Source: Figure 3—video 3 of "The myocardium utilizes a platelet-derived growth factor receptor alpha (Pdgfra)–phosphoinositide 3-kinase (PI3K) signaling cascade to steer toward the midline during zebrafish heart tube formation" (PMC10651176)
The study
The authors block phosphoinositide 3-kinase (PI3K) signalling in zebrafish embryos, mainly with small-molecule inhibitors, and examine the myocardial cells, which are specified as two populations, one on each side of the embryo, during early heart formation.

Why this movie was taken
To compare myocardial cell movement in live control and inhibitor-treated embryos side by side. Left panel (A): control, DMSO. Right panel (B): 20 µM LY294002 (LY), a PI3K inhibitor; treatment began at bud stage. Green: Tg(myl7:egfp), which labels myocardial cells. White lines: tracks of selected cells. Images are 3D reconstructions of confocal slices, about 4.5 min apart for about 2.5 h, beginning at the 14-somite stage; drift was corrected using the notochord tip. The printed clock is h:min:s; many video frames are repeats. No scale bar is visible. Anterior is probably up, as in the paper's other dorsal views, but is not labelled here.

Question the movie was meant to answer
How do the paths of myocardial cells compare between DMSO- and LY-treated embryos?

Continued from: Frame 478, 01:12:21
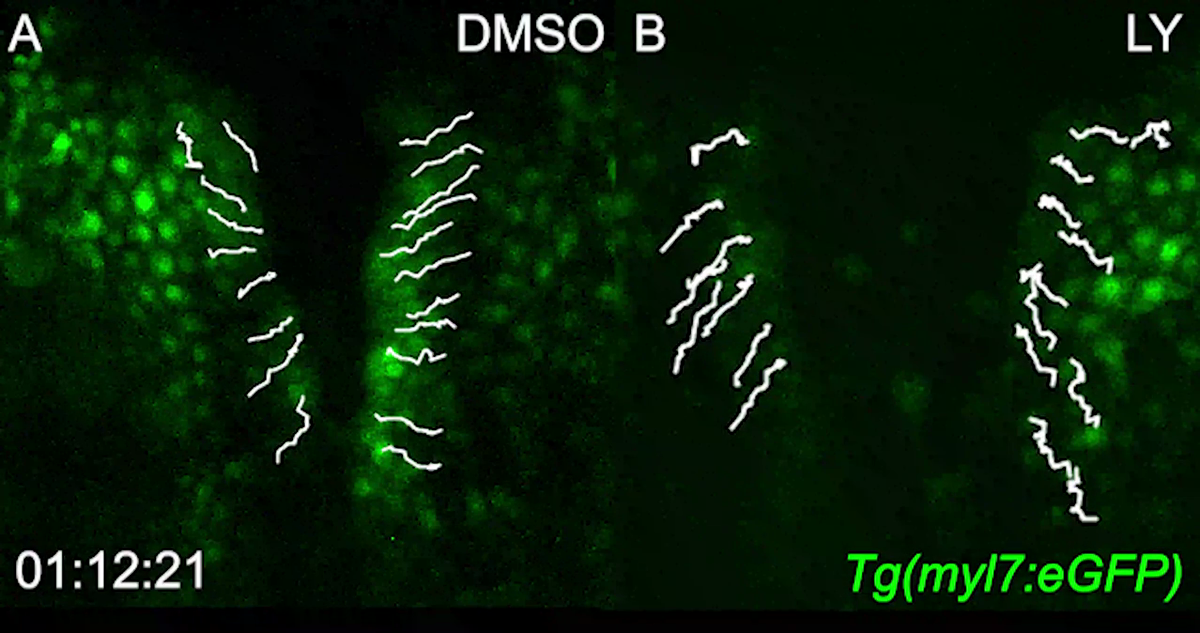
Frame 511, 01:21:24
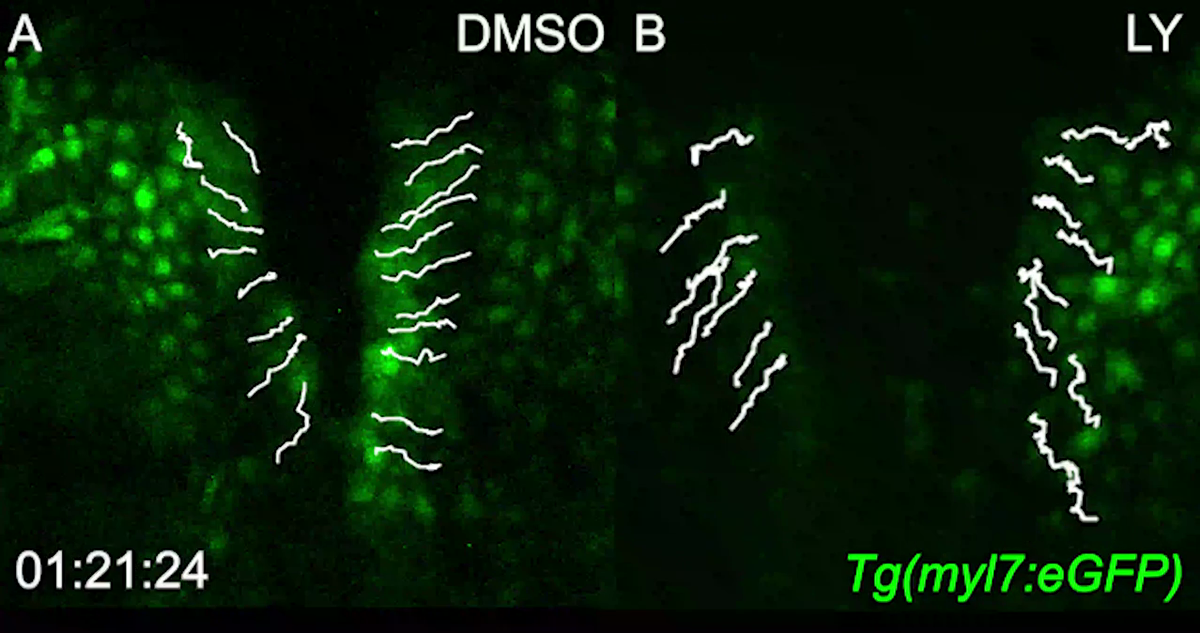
The control myocardium is still closing its gap mainly from one side. Nearly every tracked cell on the more uniform edge steps medially again, from the most anterior cell to the posterior pair, so the edge keeps advancing as a cohesive front. Opposite, most cells stay put, and the most posterior one moves forward, extending its earlier anterior turn. Slow progress there has now lasted several time points, so it looks less like a brief pause. Far lateral on that side, a GFP-positive profile passes from rounded to triangular to elongated; a cell may be stretching, or another may be entering the imaged depth.

LY-treated cells regain a little ground. On the dimmer side, two anterior-to-middle cells move mostly forward, while the most anterior inches medially. On the brighter side, the three most anterior cells take small medial steps, but posterior cells barely advance. Inhibited cells therefore still respond to some inward bias, probably too weakly or unevenly to bring the sheet across. The gap remains wide.

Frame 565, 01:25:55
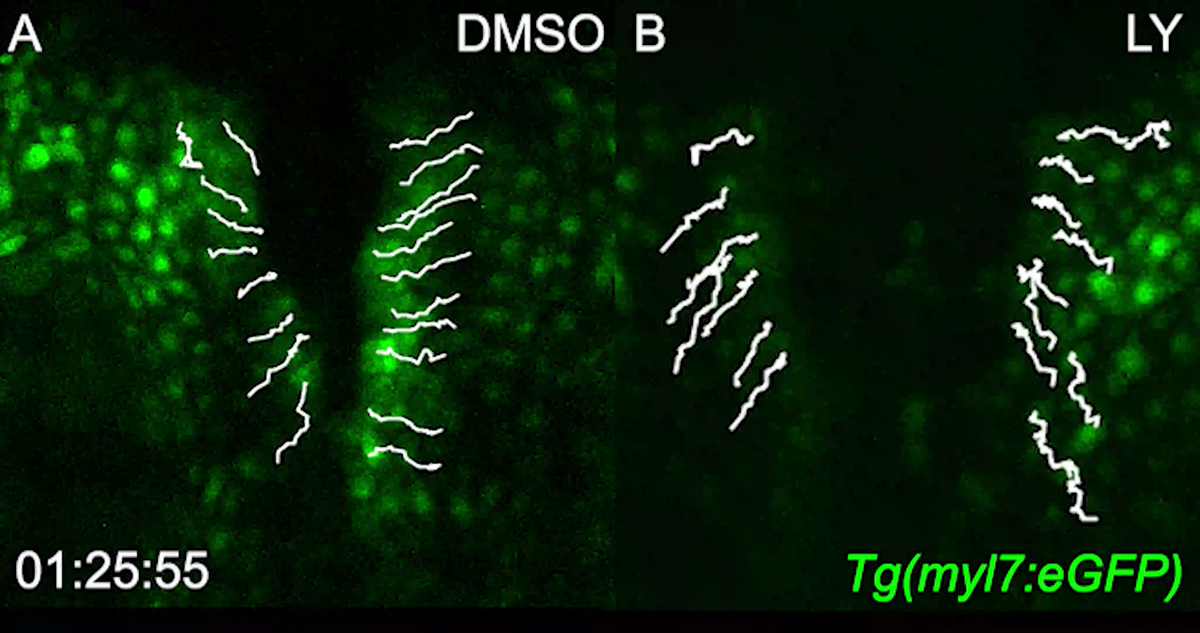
The control myocardium makes another small inward advance, again almost entirely from its more uniform side. Most tracked cells there add a short medial step, longest in the posterior half, including the posterior pair, so the edge still moves as a cohesive front. Opposite, nearly every cell holds its place, with only one cell in the posterior group inching medially. The unequal contribution therefore persists.

Far lateral on that slower side, the elongated GFP-positive profile is replaced by two smaller, separate ones, and a more anterior cell now appears broad, reaching toward its neighbours. Such abrupt change within one time point makes steady stretching less likely than fast shape change or cells crossing the imaged depth.

LY-treated cells are almost static. The two most anterior cells on the brighter side inch medially, one anterior cell opposite nudges forward and medially, and the rest barely move. Inward progress remains confined to isolated cells, consistent with poorly sustained or poorly coordinated guidance.

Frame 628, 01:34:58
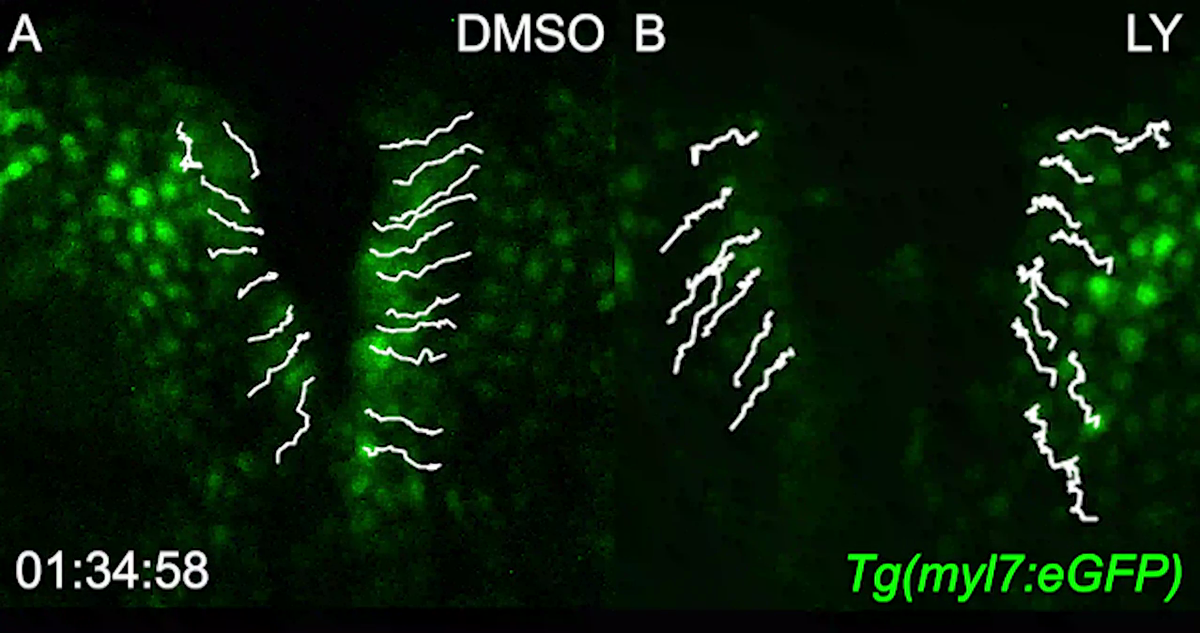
The control myocardium keeps converging, still chiefly from its more uniform side, where nearly every tracked cell from the most anterior to the posterior pair adds a short medial step and the edge stays cohesive. Opposite, the middle cells hold their places and the leading anterior cell barely shifts, but the most posterior cell turns inward after its forward detour. The remaining gap is narrowest near this level, well behind the anterior cells, so the sheets will probably meet there first.

Far lateral on the slower side, the two small GFP-positive profiles are gone and faint, differently shaped ones have appeared. This turnover, among neighbouring cells that keep their shapes, suggests motile cells changing shape or leaving the field, though cells crossing the imaged depth would look similar.

LY-treated cells on the dimmer side take small forward-medial steps, clearest in the posterior pair. On the brighter side, the curled anterior-lateral cell and an anterior-to-middle cell step medially, while the two most posterior cells move mainly forward. Inward advance under PI3K inhibition thus shifts among cells rather than spreading along the edge, consistent with poorly sustained guidance. The LY gap remains wide.

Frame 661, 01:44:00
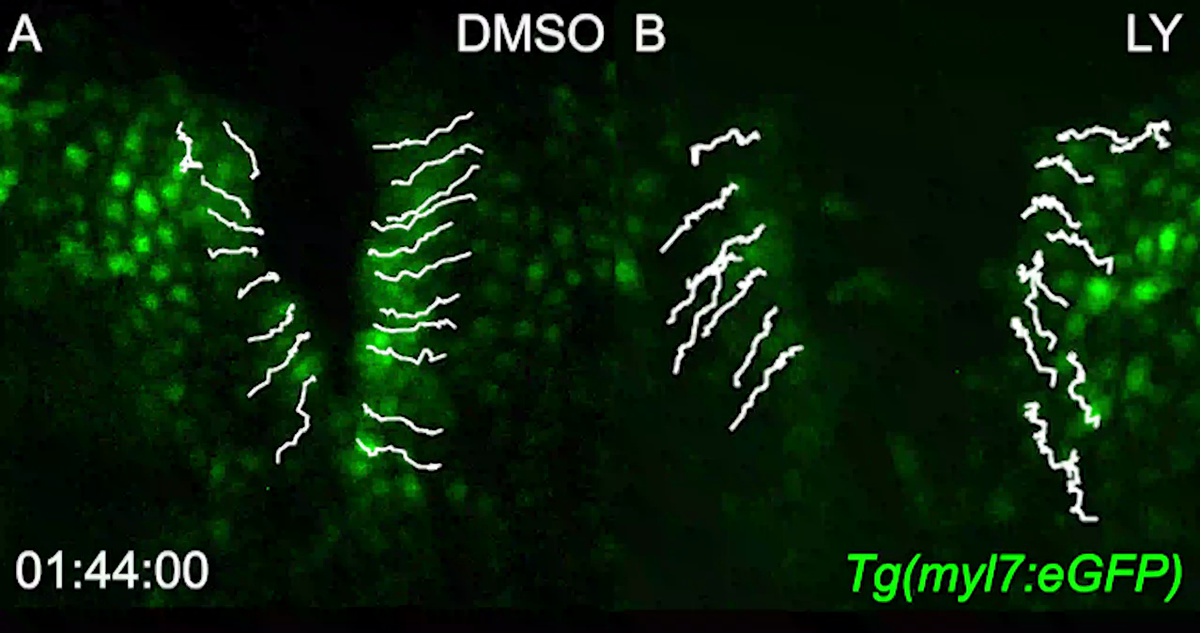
The control myocardium is still converging through a slow advance of its more uniform edge. Most tracked cells there step slightly medially, and the posterior pair also edge forward, so the sheet moves together. Opposite, the edge tracks are essentially unchanged, but the brightly myl7:egfp-positive cells lateral to them begin to slip toward the posterior. The narrowest gap stays posterior. Farther lateral, a broad, mottled GFP-positive profile appears and within one time point gives way to irregular, brighter ones beside the sheet cells, as a motile cell changing shape would, although a shift in imaged depth is possible.

LY-treated cells on the dimmer side advance fairly consistently: most take medial or forward-medial steps, including the most posterior cell, while the most anterior holds still. Allowing for the LY panel's apparently larger magnification, this side has by now moved inward about as far as the slower control sheet, but nearly as far forward as inward. On the brighter side, one posterior and a few anterior cells make small medial steps. Misdirected movement therefore fits better than weak motility, at least on the dimmer side. Reduced PI3K signalling probably impairs medial steering, directly or through the endoderm. A GFP-positive cell in the gap, apart from both sheets, lies stretched out toward the dimmer side.

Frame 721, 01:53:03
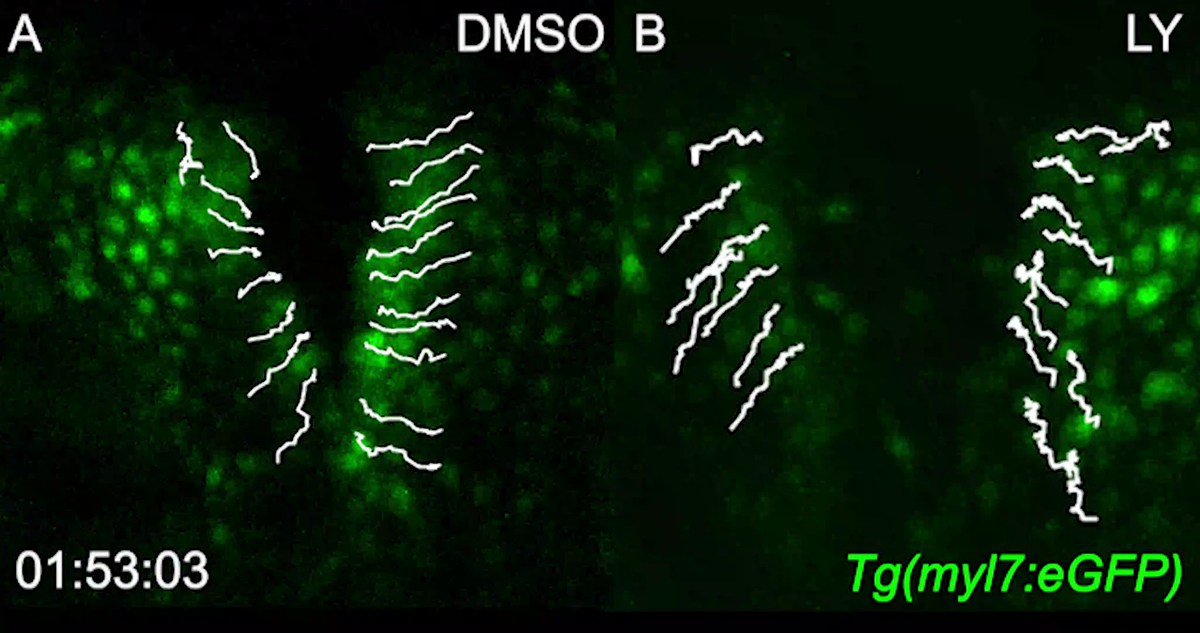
The control myocardium keeps closing its gap from the more uniform side, where some tracked cells add small medial steps, clearest in the most anterior cell and a few middle ones. The posterior pair now moves at least as much forward as inward, so the sheet still advances together while its posterior end turns. Opposite, the medial edge hardly progresses, but the brighter myl7:egfp-positive cells behind it shift posteriorly as a group by about half a cell spacing, and the most anterior-lateral tracked cell slips the same way. Lateral cells sliding past a slow edge could mean that this sheet is shearing or rotating. Lateral cells of the opposite sheet shift much less, which argues against drift of the whole embryo, though a tilt could still contribute.

LY-treated cells remain motile without closing their gap. On the dimmer side, one middle cell takes a clear medial step while its neighbours inch along; on the brighter side, the curled anterior-lateral cell heads inward again and the second most posterior edges forward. Medial movement is thus still possible under PI3K inhibition, but neighbours seldom share it, consistent with impaired steering in the myocardium or its substrate. The isolated GFP-positive cell in the gap has reached the dimmer sheet's margin; its independent path suggests it is not part of the sheet.

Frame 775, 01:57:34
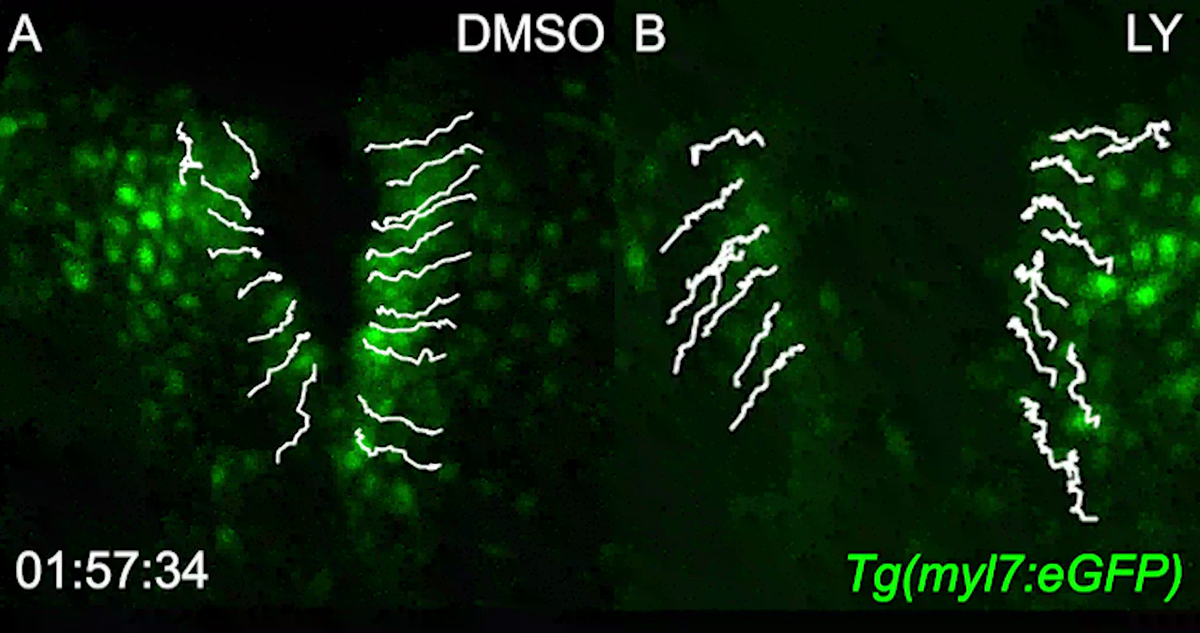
Both control sheets make only small gains at their edges, so fusion is creeping forward rather than accelerating. On the more uniform side, the two most anterior cells and one middle-to-posterior cell inch medially, while the rest, including the posterior pair, almost hold their places. Opposite, the medial edge is nearly static, with only posterior cells nudging forward. The brighter myl7:egfp-positive cells behind that edge nevertheless keep slipping posteriorly at nearly the same pace as before, now with a slight medial component. The lateral part of this sheet therefore still moves past its slow margin, which supports shearing or rotation, although a tilt of the embryo is not excluded.

LY-treated cells still take isolated medial steps, now mainly anteriorly: the most anterior cell on the dimmer side and the leading anterior cells opposite edge inward, while posterior cells barely move. Inward movement persists under PI3K inhibition, but the gap remains wide. Lateral to the brighter edge, a large GFP-positive profile disappears and neighbouring cells change brightness within one time point, more likely from cells crossing the imaged depth than from changing myl7 expression.

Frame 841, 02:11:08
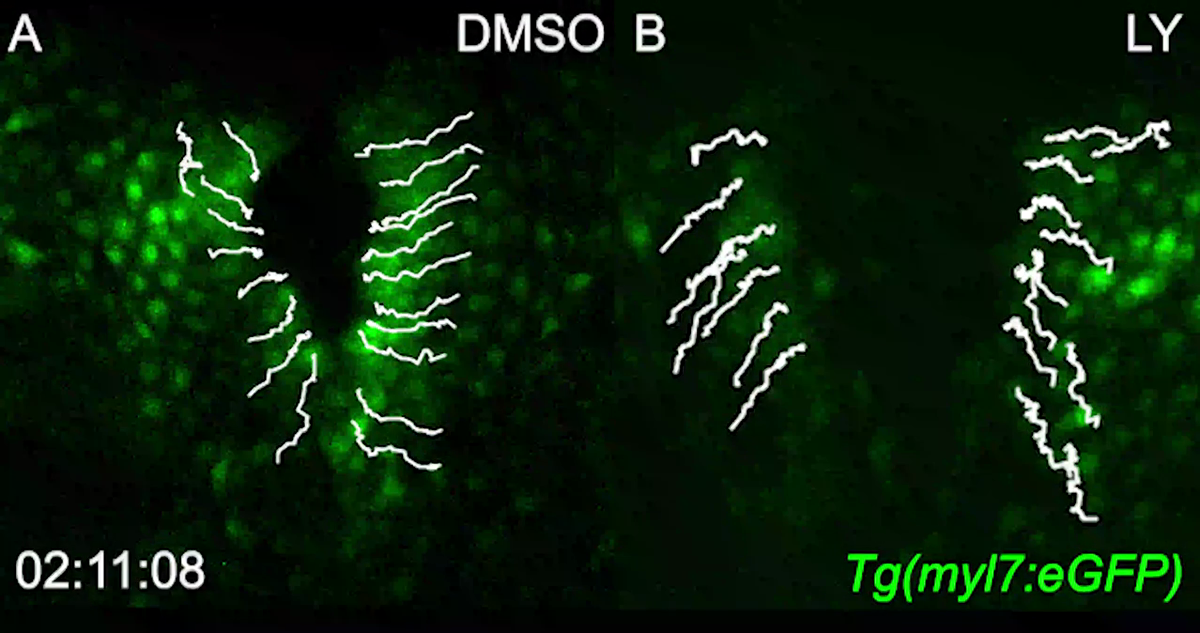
The control sheets are now coming together behind a still-open central gap. GFP-positive cells nearly bridge the midline posteriorly, although contact cannot be confirmed, and the anterior margins also lean inward, so the gap is becoming an oval. This strengthens the guess that the sheets are curving around a future ring. On the more uniform side, the two most anterior cells step medially, while the posterior pair moves mostly forward; opposite, the most posterior cell also moves forward. Posterior cells are thus turning along the closing margin, perhaps as they meet cells from the other side. The bright myl7:egfp-positive cells behind the slower edge have stopped slipping posteriorly and now shift medially, as does the most anterior-lateral tracked cell, so the lateral part of this sheet has joined the convergence.

LY-treated cells gain a little: one middle and one posterior cell on the dimmer side step medially, and anterior cells opposite inch inward while the second most posterior moves forward and slightly medially. These scattered steps leave a wide gap, consistent with impaired medial steering rather than lost motility.

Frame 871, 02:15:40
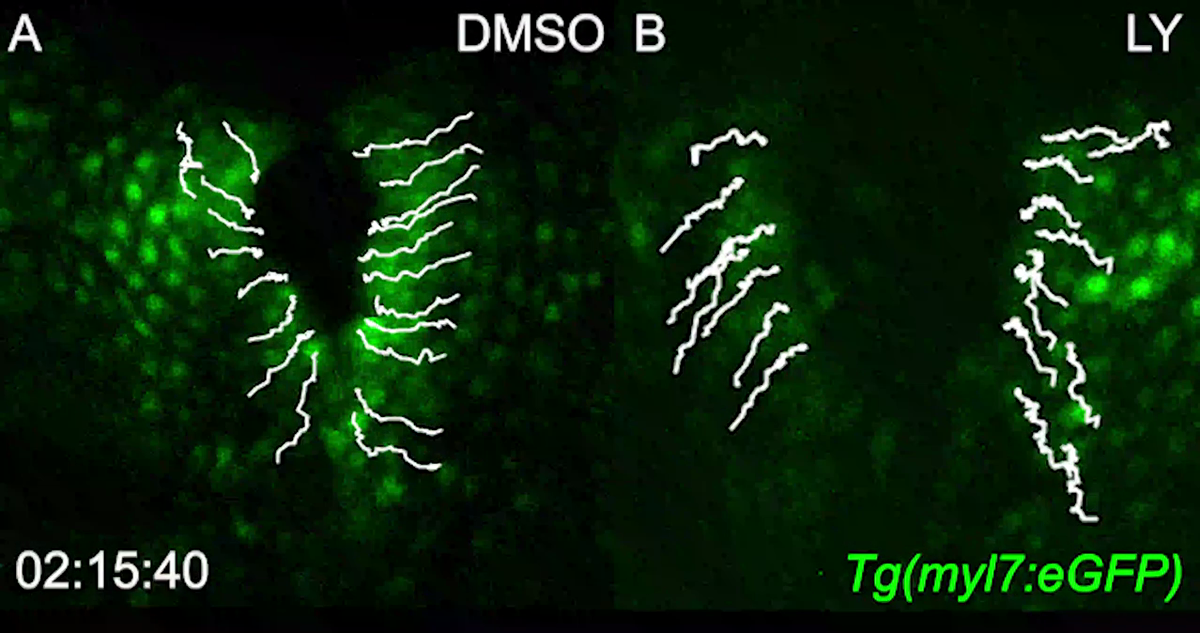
The control myocardium makes only small gains, and the clearest are at the posterior end of the gap, where the two sheets are drawing together. On the more uniform side, the most posterior cell steps forward along the closing margin and a middle-to-posterior cell also turns forward, while the most anterior cell barely shifts. On the formerly slower side, posterior cells only just edge toward the gap, but more myl7:egfp signal fills the space between the sheets there, leaving the near-bridge more continuous. Untracked cells crowding together or entering the imaged depth would explain this better than new expression within one time point, and contact is still unproven. With middle cells nearly still, the central gap stays open, as expected if the sheets are closing around a future ring rather than zipping shut along their length.

LY-treated cells barely move: a few anterior and middle cells on the brighter side add the smallest of steps, and the dimmer side is almost static. The gap remains wide, so isolated inward steps still do not add up to sheet convergence.

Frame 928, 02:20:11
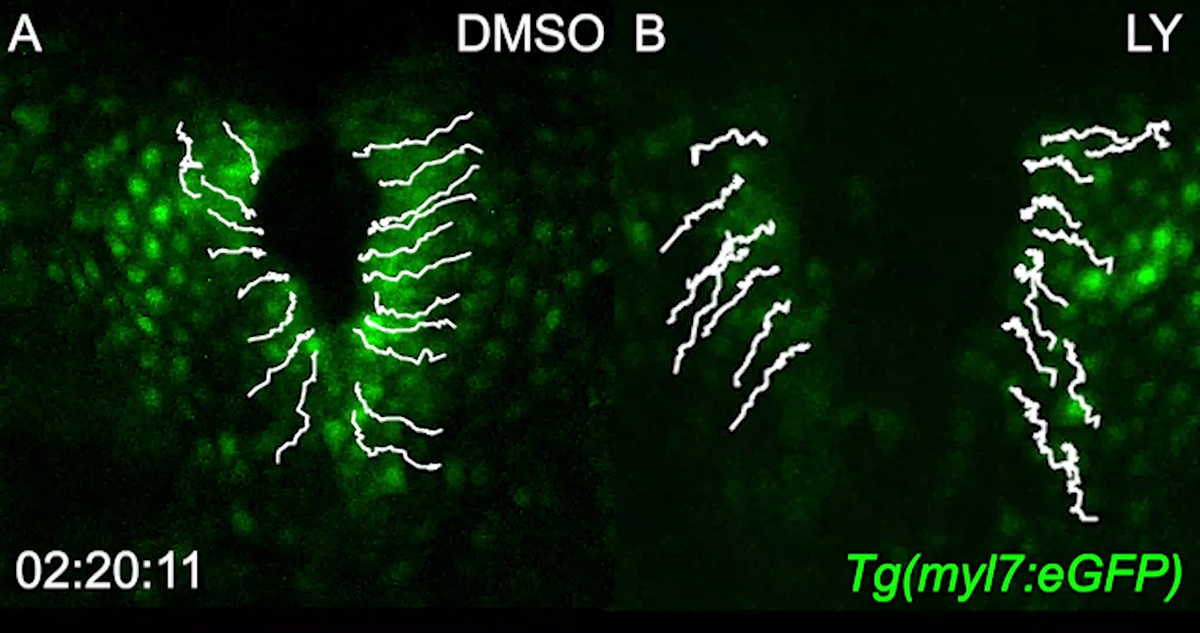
The control myocardium hardly moves over this interval. The anterior member of the posterior pair edges forward along the closing margin, while almost every other tracked cell moves little or not at all. The myl7:egfp signal is somewhat brighter along the more uniform edge and around the posterior near-bridge. Cells packing together or shifting in depth could cause this, with some rising expression possible, but true contact remains unproven. The rounded central gap persists, so the sheets still appear to be closing around a future ring from the posterior end.

LY-treated cells also move little: two middle cells and the posterior pair on the dimmer side nudge forward or medially, and so do two posterior cells opposite. With both embryos this quiet, their current speeds say little. The accumulated paths are more telling. Control paths fan inward toward the gap, slanting backward anteriorly and forward posteriorly, whereas many LY paths run diagonally forward or are kinked, beside a wide gap. That supports impaired medial steering, in the myocardium or its substrate, over lost motility.

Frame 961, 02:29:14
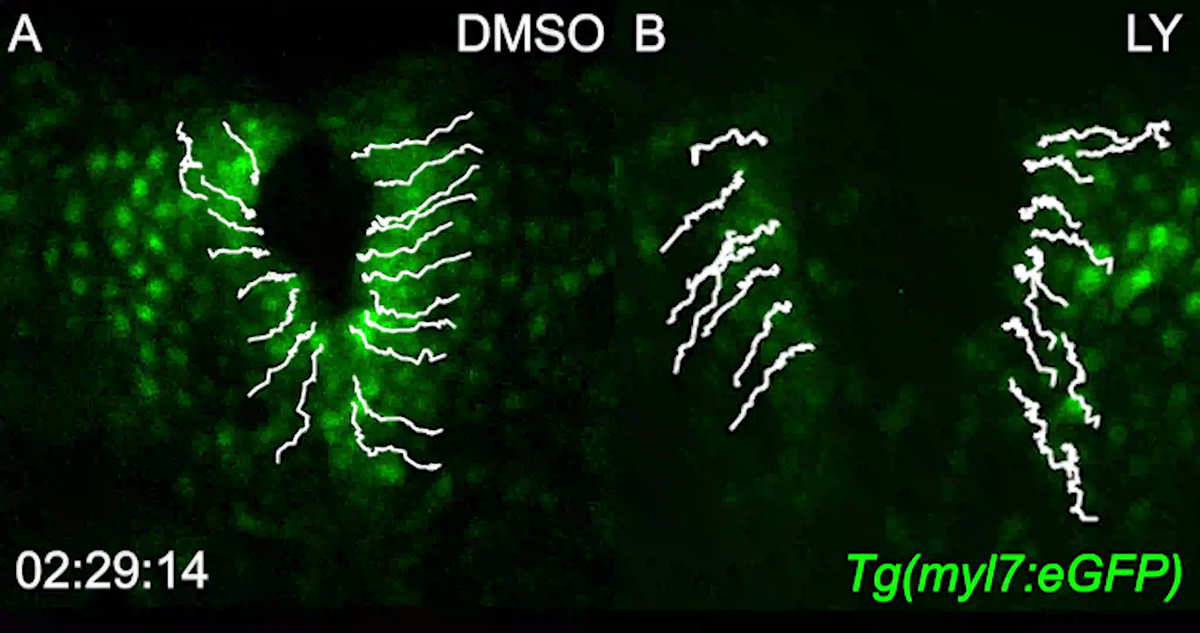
The control sheets are still closing around the persistent central gap, with the clearest movement at its posterior end. On the formerly slower side, the two most posterior cells edge forward and medially and a middle-to-posterior cell moves inward, while the opposite margin gains only slightly and both members of its posterior pair move forward. Cells on both sides thus turn along the closing margin, supporting a future ring, though contact at the near-bridge remains unproven. Anteriorly, myl7:egfp brightens beside the gap and faint signal begins to span its rim, perhaps from packing, depth or rising expression.

In the LY embryo, the most posterior cell on the dimmer side inches medially, a few anterior-to-middle neighbours take short steps, and opposite the curled anterior-lateral cell moves inward while two posterior cells move forward. After about 2.5 h, a wide gap remains although the cells have kept moving. PI3K signalling therefore seems to promote medially directed, coordinated movement more than motility itself, although this pair of embryos cannot show whether it acts in the myocardium, the endoderm or both.

